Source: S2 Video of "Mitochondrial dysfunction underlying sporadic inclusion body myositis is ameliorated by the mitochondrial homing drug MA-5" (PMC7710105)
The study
The authors study mitochondria in muscle and skin cells from patients with sporadic inclusion body myositis (sIBM), a muscle disease of older adults, and test the mitochondria-homing compound mitochonic acid-5 (MA-5) on these cells.

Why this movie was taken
It is the skin-fibroblast part of the live imaging of mitochondria; a companion movie shows sIBM myoblasts. Cultured human sIBM fibroblasts were treated for 24 h with 0.1% DMSO (vehicle control) or 10 µM MA-5. Mitochondria are stained with MitoTracker Green (green) and filmed on a Keyence BZ-X700 fluorescence microscope. Two panels play side by side: the window title lists DMSO first, marked as the reference, and MA-5 second, marked as the comparison, so left is most likely DMSO and right MA-5 (the caption says upper and lower instead). The label 'THK25' is not explained. The printed clock runs from 0 to 4 min 55 s over 60 frames, about 5 s apart. A scale bar is drawn, but its length is not given for this movie.

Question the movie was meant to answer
How do mitochondria look and move in sIBM fibroblasts, and does this differ between DMSO and MA-5?

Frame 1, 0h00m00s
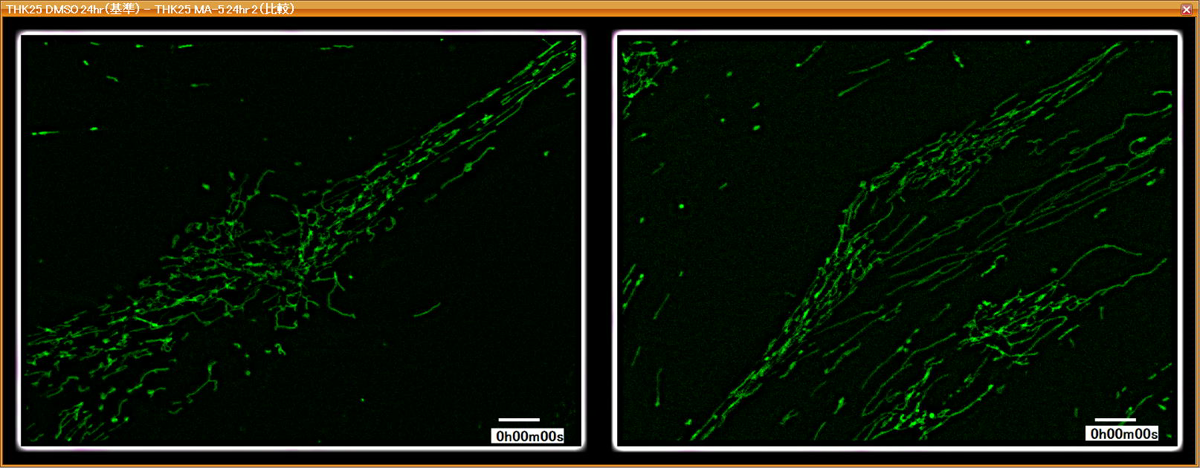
These are cultured skin fibroblasts from an sIBM patient, visible only through their mitochondria, because MitoTracker Green accumulates in these organelles and follows their mass and shape more than their membrane potential. In fibroblasts generally, mitochondria form tubules that fuse through mitofusins and OPA1, divide through DRP1, and travel along microtubules on kinesin and dynein, so network shape reflects the balance of these processes. MA-5 is reported from other work to bind mitofilin at the cristae junctions and to help ATP synthase assemble into oligomers, raising ATP output. The experiment asks whether 24 h of this treatment alters mitochondrial shape and movement over five minutes.

In the presumed DMSO panel, one spindle-shaped cell holds many short, often curled mitochondria crowded around its centre, probably beside the nucleus, while those in its processes line up along the cell axis, as microtubule tracks would impose. In the presumed MA-5 panel, several cells carry many long, thin, nearly parallel tubules, some branched, alongside dense clusters and a few bead-like or isolated short mitochondria. The MA-5 cells therefore look more elongated and connected at the start, but cell spreading could produce part of that difference, few cells are in view, and a single frame says nothing yet about motility, fusion or fission.

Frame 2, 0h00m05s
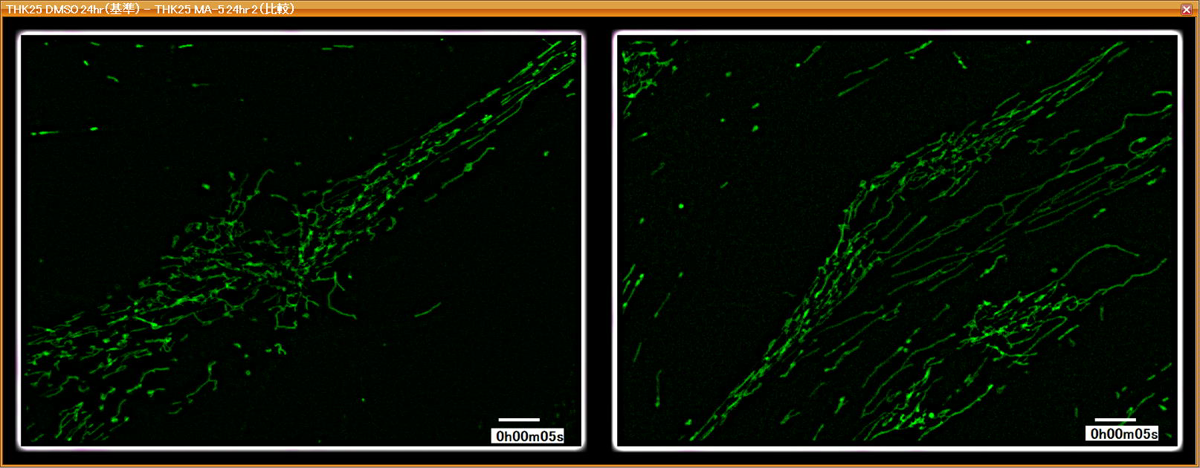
Mitochondria in both panels mostly hold their positions over these five seconds, which suggests that most are paused or tethered to the cytoskeleton. One exception lies in the presumed MA-5 panel, beyond the narrow cell: two tubules that touched end to end at the start now have a clear gap between them, and the one nearer the neighbouring dense cluster has shifted along the line they shared. This could be a division just completed, or two separate neighbours parting as a motor pulls one away.

Elsewhere in the presumed MA-5 cells the long parallel tubules keep their alignment, and a free arm hanging from a forked junction curls slightly at its tip. The small isolated dots barely shift, so they probably sit in thin parts of cells that hold few other mitochondria. In the presumed DMSO cell, the curled mitochondria near the centre and the hooked tubule at its edge keep their shapes, with only slight flexing.

In other cultured cells, motor-driven runs often reach a few tenths of a micrometre per second, interrupted by long pauses. The shape difference between the panels persists, but this interval is too short to compare motility.

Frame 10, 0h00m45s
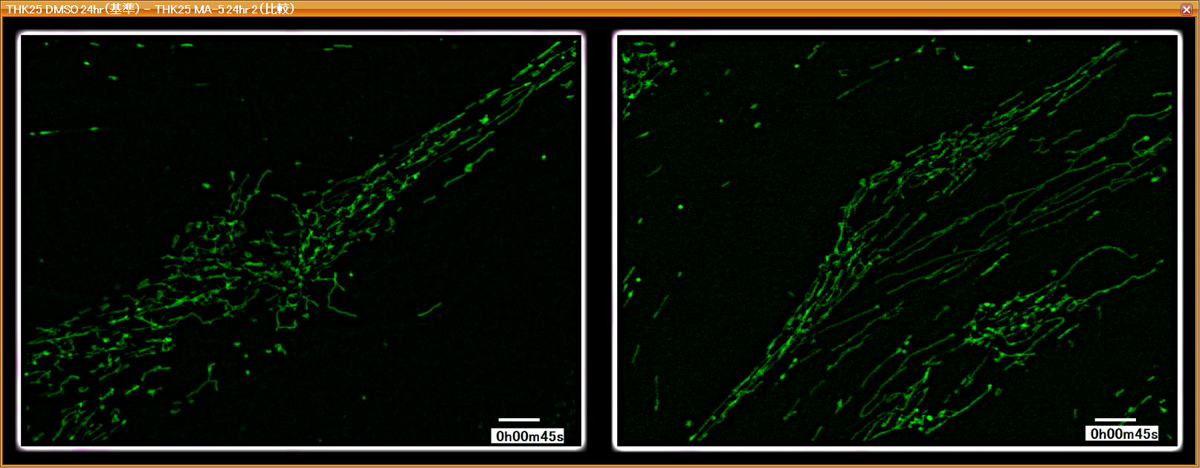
Mitochondria in both panels now part or travel at a few places, while the overall layout of both networks stays the same. In the presumed DMSO cell, a bent tubule near the end of one process loses its connection to the short, bright piece at its tip between about 0 min 10 s and 0 min 20 s, and the gap then stays open. This is probably a division, unless two end-to-end neighbours simply separated. Nearby, a short curved tubule folds over into a small loop by about 0 min 35 s. The crowded short mitochondria shift slightly against one another, and the hooked tubule and lone rod remain.

In the presumed MA-5 panel, the short tubule that parted from its neighbour slides on along the same line by most of its own length until about 0 min 20 s, then stalls and folds back on itself. That is what a motor-driven run followed by a pause would look like. A long arched tubule beside a dense cluster draws back and curls at its free end. A very short mitochondrion lying close to one of the parallel tubules swings until it stands against it like a side spur; whether they join cannot be told.

The shape difference remains, and neither panel is entirely static.

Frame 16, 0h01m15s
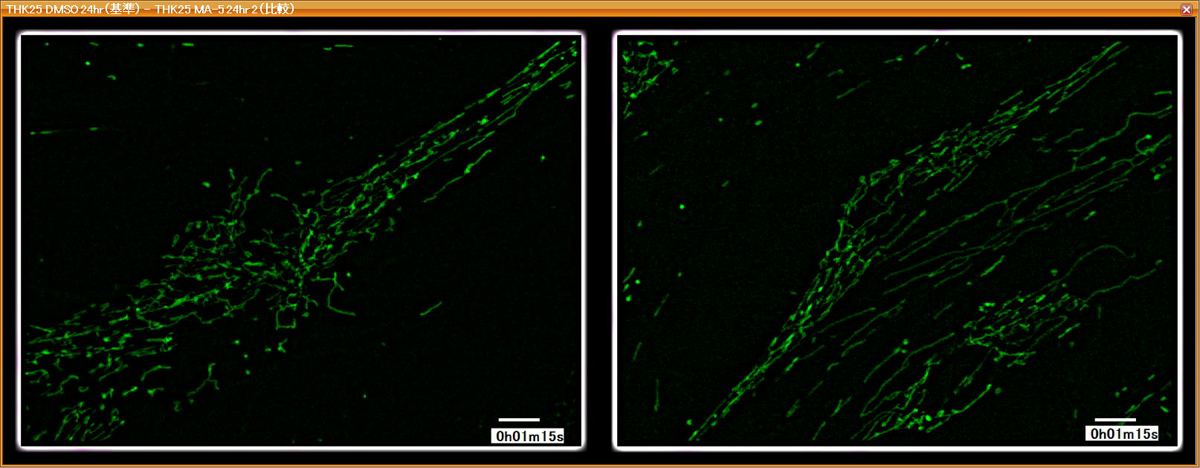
Elongated mitochondria in the flat presumed MA-5 cell are being cut into shorter ones. One of the long parallel tubules breaks near its middle at about 0 min 55 s; both halves stay in view and the gap between them widens to 1 min 15 s, so this looks like a true division. A short, thick rod lying alone between the array and a dense cluster also sheds a piece. A bead forms at its tip, hangs on a thin thread at 1 min 00 s, and sits apart from 1 min 05 s on. In other cells, DRP1 completes such cuts after the tubule constricts, and small fragments shed from a tip can be destined for mitophagy. Nothing here reports DRP1 or this fragment's fate.

The short spur leaning on another parallel tubule lets go of it and lies clear by about 1 min 10 s. It is therefore a separate small mitochondrion that touched the tubule, not a branch.

The presumed DMSO cell shows mainly local flexing, with its hooked tubule and lone rod nearly unchanged and its earlier gap still open. Cuts are easier to recognise among the well-separated tubules of the flat cell than in the crowded one, so these two events do not establish a treatment difference.

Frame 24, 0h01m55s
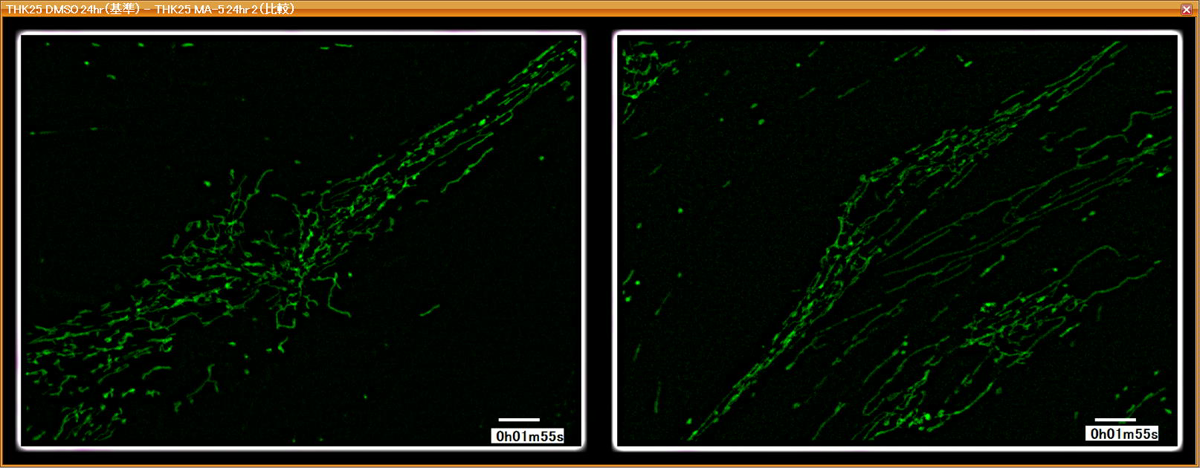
The small fragment shed by the lone rod is carried away along the cell axis, the clearest transport so far. It leaves its place near the rod at about 1 min 20 s, pauses between 1 min 30 s and 1 min 40 s as it passes a short mitochondrion, runs on, and by 1 min 55 s reaches a pair of beads at the tip of a tubule. It covers about two lengths of the scale bar in 40 s, with fast steps and a pause, as expected of a motor on a microtubule rather than of drift. If the bar stands for 10 µm, which is not stated, its fastest steps approach 0.8 µm/s. The run also shows that fragment and rod had fully separated.

A second division occurs below the parallel array. A dumbbell-shaped mitochondrion thins at its waist and splits into two bodies by about 1 min 40 s, which stay apart. The mobile short tubule beyond the narrow cell also resumes its slide. The forked junction holds.

In the presumed DMSO cell, the crowded short mitochondria jostle, while the box-shaped loop, hooked tubule and lone rod remain. The presumed MA-5 signal dims somewhat, more likely from bleaching or focus than from loss of mitochondria. Visible motility is now greater in the flat presumed MA-5 cell.

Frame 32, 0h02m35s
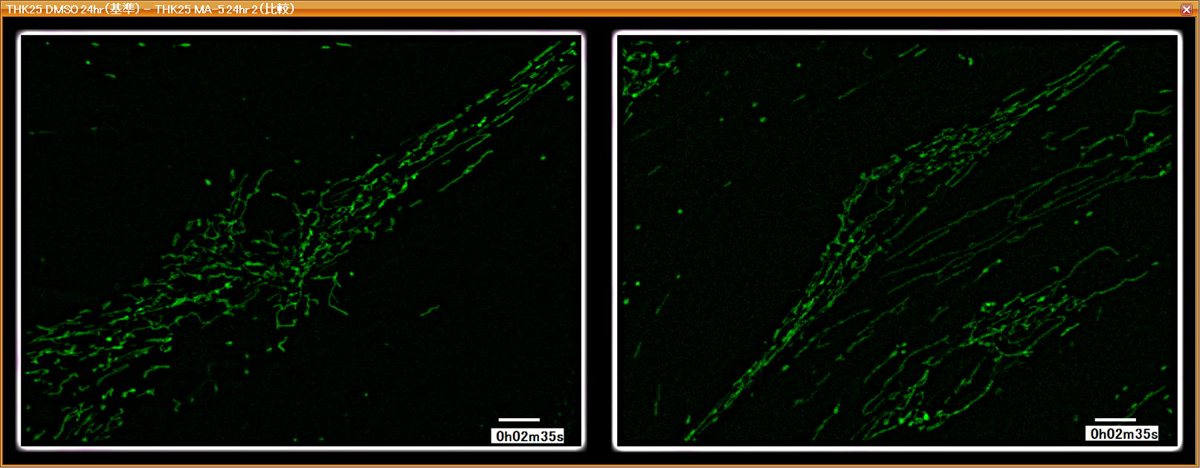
Transported mitochondria come to rest in this interval, while most others keep bending in place. In the presumed MA-5 cells, the fragment that ran from the lone rod stays beside the paired beads and shifts around the upper one for about 40 s. Whether it docks, fuses or only shares their track cannot be told. The mobile short tubule beyond the narrow cell slides on until about 2 min 20 s and then stops, having moved more than two of its own lengths since the start. The two halves of the divided dumbbell move further apart, confirming that they are independent.

Among the long tubules, the forked junction remains intact, and its hanging arm bends until its tip meets a neighbouring tubule. The small mitochondrion that once leaned on a parallel tubule drifts back onto it at about 2 min 20 s. Tubules along the lower edge of the dense cluster briefly line up into a rounded arch, which sliding alone could produce.

In the presumed DMSO cell, the crowded mitochondria jostle, but the box-shaped loop, hooked tubule and lone rod remain recognisable. Thin tubules in the flat cell look patchier as their signal weakens, which alone cannot be read as fragmentation. Directed movement is visible there but not in its dense neighbours.

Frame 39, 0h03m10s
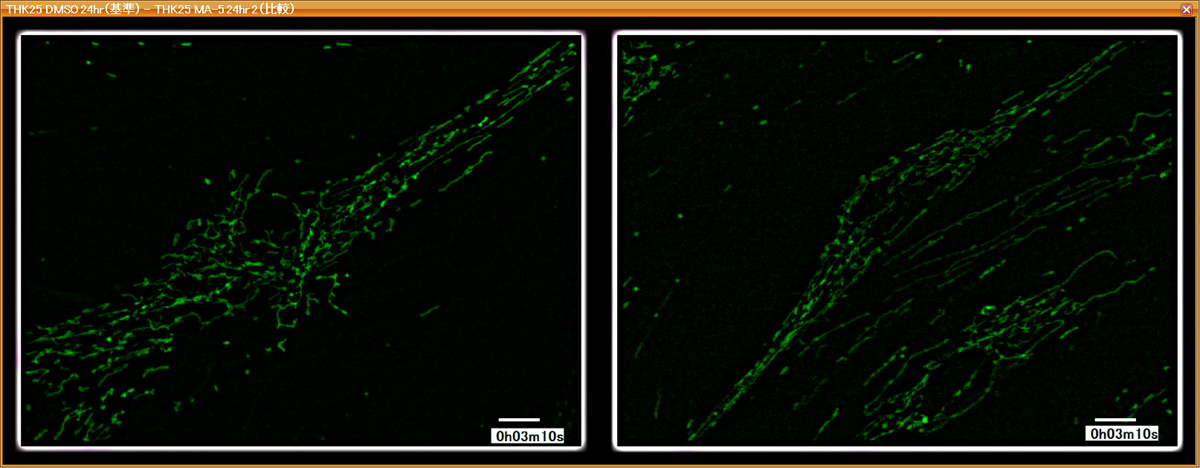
The forked tubule network in the flat presumed MA-5 cell is cut at its junction, the plainest division so far. At 2 min 35 s a long tubule still runs without a break into the fork; at 2 min 40 s the link thins, and by 2 min 45 s a complete gap separates the tubule's free end from a bright knob on the fork. Both ends stay in view and apart to 3 min 10 s. A division at a branch point fits, and loss of focus would hardly open one sharp, lasting gap between two clear ends. The fork's hanging arm also lets go of its neighbour and draws back.

From the neighbouring lower cluster, a tubule's tip extends toward the pointed junction under the dense cluster and nearly reaches it by 3 min 10 s, but only a faint signal bridges them, so fusion is not shown. The lone rod starts to narrow near the tip opposite the one that shed the earlier fragment. The bead on one parallel tubule is most likely the small mitochondrion that returned to it, rather than a local swelling.

The presumed DMSO cell shows crowded mitochondria shifting slightly and its lone rod in place. The flat cell is thus both the more elongated and, visibly, the more actively dividing.

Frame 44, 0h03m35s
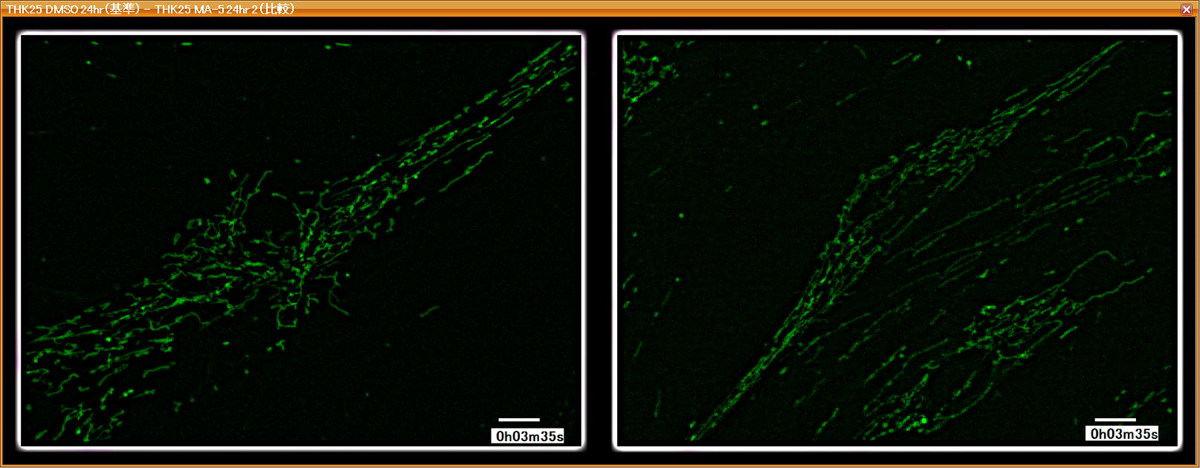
The lone rod in the flat presumed MA-5 cell divides a second time, now at its other end. Its waist, already narrow at 3 min 10 s, loses its bridge by about 3 min 25 s. The larger part then pulls into a short wedge while a small piece stays behind at the old tip position. The earlier fragment left from the opposite tip and travelled away, so this is a new cut. The wedge's rapid shortening looks like recoil once tension across the waist is released, though a motor pulling on it could do the same.

Within the parallel array, a long tubule is also interrupted at about 3 min 15 s to 3 min 25 s. One free end then appears to bend round and meet the tip of its neighbour, so that by 3 min 35 s the two make a narrow hairpin. The ends may have fused or may only overlap.

The tubule tip that had nearly reached the pointed junction below the dense cluster no longer does so, which argues against a fusion there. The gap at the fork stays open.

In the presumed DMSO cell, the crowded mitochondria only jostle, and the box-shaped loop and lone rod remain.

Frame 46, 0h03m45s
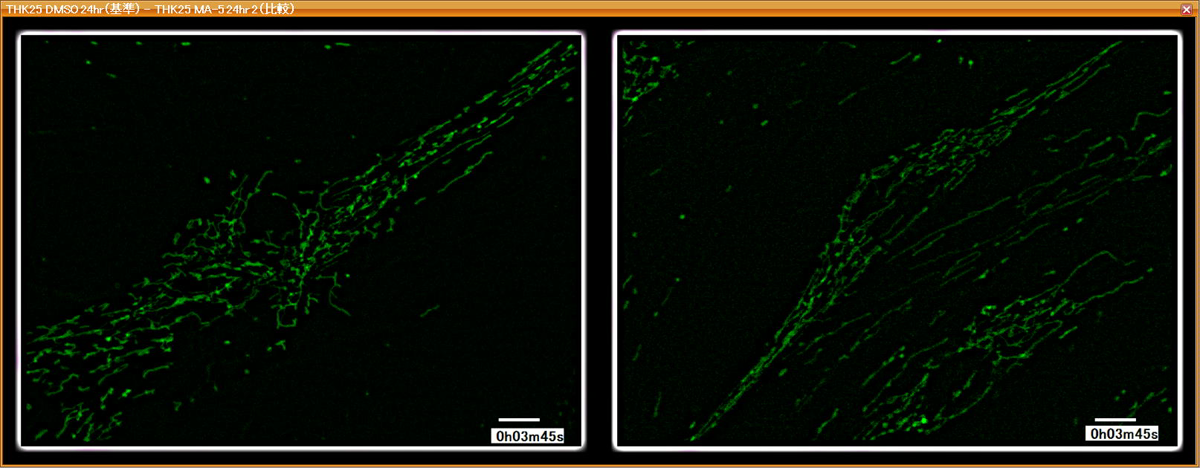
Both fibroblast populations hold their mitochondrial layout over these 10 seconds, with only slight local flexing, so the recent cuts are followed by a pause rather than by further scattering. In the presumed MA-5 cells, the wedge-shaped mitochondrion and the small piece from its tip stay apart without drifting further. The gap has now lasted about 20 s, which strengthens the case for a completed division, although a faint body in between means that a very thin remnant could still lie there. The wedge slims slightly, perhaps as it relaxes or tilts.

The narrow hairpin within the parallel array keeps its smooth bend, which favours joined ends over a chance overlap. The gap at the former fork, the paired beads and the pointed junction below the dense cluster all persist. Some thin tubules look fainter and more broken, but without any retracting ends this fits bleaching or a focus shift better than fragmentation.

The presumed DMSO cell keeps its box-shaped loop and lone rod while its crowded mitochondria barely shift. In an interval this quiet the two panels do not differ visibly in motility.

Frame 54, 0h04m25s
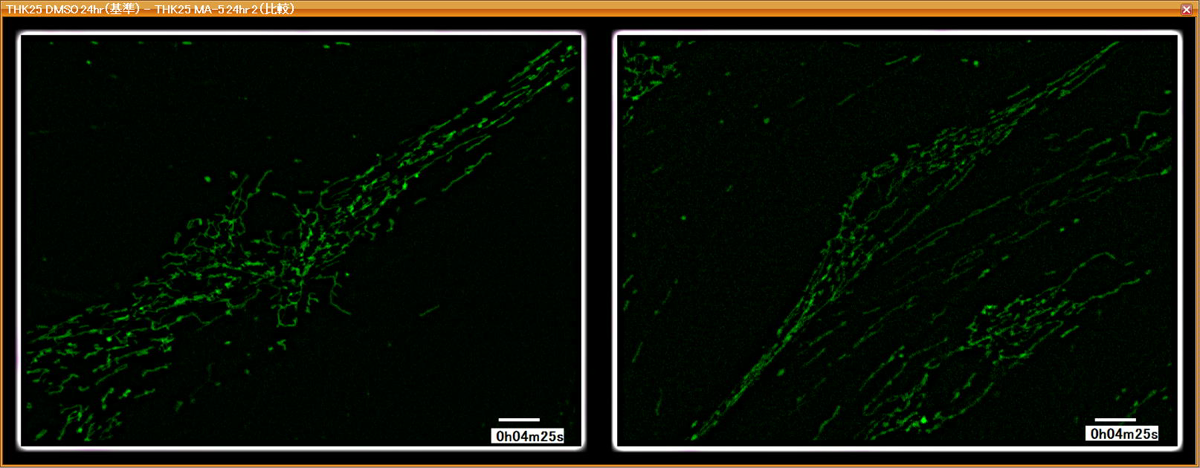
Mitochondria in the flat presumed MA-5 cell keep changing shape without moving far. The lone wedge-shaped mitochondrion stretches back into a slimmer rod by about 4 min 00 s, so its earlier shortening was elastic or due to tilting. It does not rejoin the small piece, which still lies beyond the gap, so the division appears complete.

Beside the lower dense cluster, a small curled mitochondrion closes almost into a ring at about 4 min 00 s to 4 min 10 s and then opens again by 4 min 25 s. A loop that reopens this quickly was probably held by contact or overlap, not by fusion of its ends.

The narrow hairpin within the parallel array persists as a loop. The long tubule running beside it fades almost to background and then faintly reappears, so defocus explains that loss better than fragmentation; bleaching adds to it. The gap at the former fork lies in this dimming region and becomes harder to judge.

The presumed DMSO cell keeps its box-shaped loop, and its crowded mitochondria barely shift. Its lone rod, far from the crowded centre, is losing signal too, so the dimming is not confined to the presumed MA-5 cells.

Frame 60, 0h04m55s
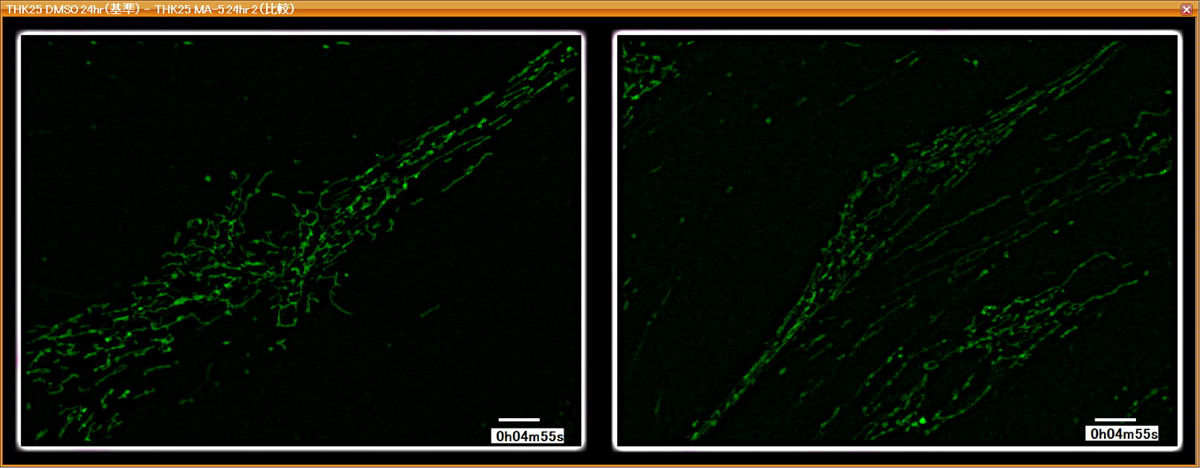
The small curled mitochondrion beside the lower dense cluster closes into a ring again. It is open at 4 min 25 s, nearly closed by about 4 min 40 s, still shows a slight gap now and then, and forms a closed outline at 4 min 55 s. Because it had closed and reopened shortly before, its ends are probably curling past each other, and fusion is not shown. In other work, light-driven oxidation of cells stained with MitoTracker Green and loaded with a photosensitiser caused fission and, later, shortening within about two minutes (PMC10691360), so illumination could contribute to the shape changes here, but nothing in the movie reports it.

The small piece cut from the lone rod rounds up into a compact body and stays separate from it, as expected of a completed division. The hairpin among the parallel tubules persists.

The presumed DMSO cell keeps its box-shaped loop and fading lone rod. Over nearly five minutes, then, most mitochondria in both panels flexed in place, while those in the flat presumed MA-5 cell were the longest and also the ones most visibly cut and moved. With so few cells, differing cell shapes and uncertain panel identity, the movie alone cannot attribute this to MA-5.

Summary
Most mitochondria in these sIBM fibroblasts, marked by MitoTracker Green, flex in place, but those of one flat, spread cell in the presumed MA-5 panel are repeatedly cut and moved. In fibroblasts generally, fusion, fission and motor transport along microtubules set the network's layout; alignment with the cell axis here fits such tracks.

In the presumed MA-5 panel, a long tubule breaks at about 0 min 55 s, and a lone rod sheds a tip fragment by 1 min 05 s. That fragment runs about two scale-bar lengths between 1 min 15 s and 1 min 55 s, pausing once, and stops beside a bead pair. A dumbbell-shaped mitochondrion splits by 1 min 40 s. A short tubule elsewhere slides more than two of its own lengths by about 2 min 20 s. A forked tubule is cut at its junction at 2 min 40 s to 2 min 45 s, and the lone rod divides at its other end by 3 min 25 s. Two tubule ends meet in a hairpin by 3 min 35 s, and a curled mitochondrion closes, reopens and closes again after 4 min 00 s; fusion is not shown for either. In the presumed DMSO cell, one tubule probably divides by 0 min 20 s; otherwise its crowded mitochondria mainly jostle.

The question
The movie answers it partly. At 0 min 00 s the presumed DMSO cell has many short, curled mitochondria around its centre, whereas some presumed MA-5 cells carry longer, parallel tubules. Movement differs too, but by cell as much as by panel. Early in the movie, about 31% of tracked mitochondrial features in the flat presumed MA-5 array shift by more than a tenth of the scale bar in 30 s, against about 3% in the dense clusters beside it, 7% in the narrow cell and 1–5% in regions of the presumed DMSO cell. Divisions are also easiest to see where tubules lie apart. Few cells, differing cell shapes and uncertain panel identity therefore prevent attributing the shape or motility contrast to MA-5. Late signal loss makes tubule length harder to judge, and without healthy fibroblasts nothing here can be called disease-specific.

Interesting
1. Dense clusters in the presumed MA-5 panel move about as little as the presumed DMSO cell, while the flat cell between them is far livelier. Cell spreading may govern motility as much as treatment does. The difference is measured, its cause a guess. Micropatterned cells of fixed shape, with or without MA-5, would test this.

2. The lone rod divides at both ends: one fragment is carried off, the other stays. Whether a fragment recruits a motor may depend on its contents or on nearby microtubules. The different fates are clear, the reason unknown. Imaging microtubules together with a membrane-potential dye and a mitophagy reporter would help.

3. The longest tubules are the ones seen dividing, while their signal falls. Light stress could drive the cuts, and long, separate tubules also simply show cuts best. The divisions are fairly certain, the cause open. Repeating the film at several light doses, with a matrix-targeted fluorescent protein and focal stacks, would separate these.

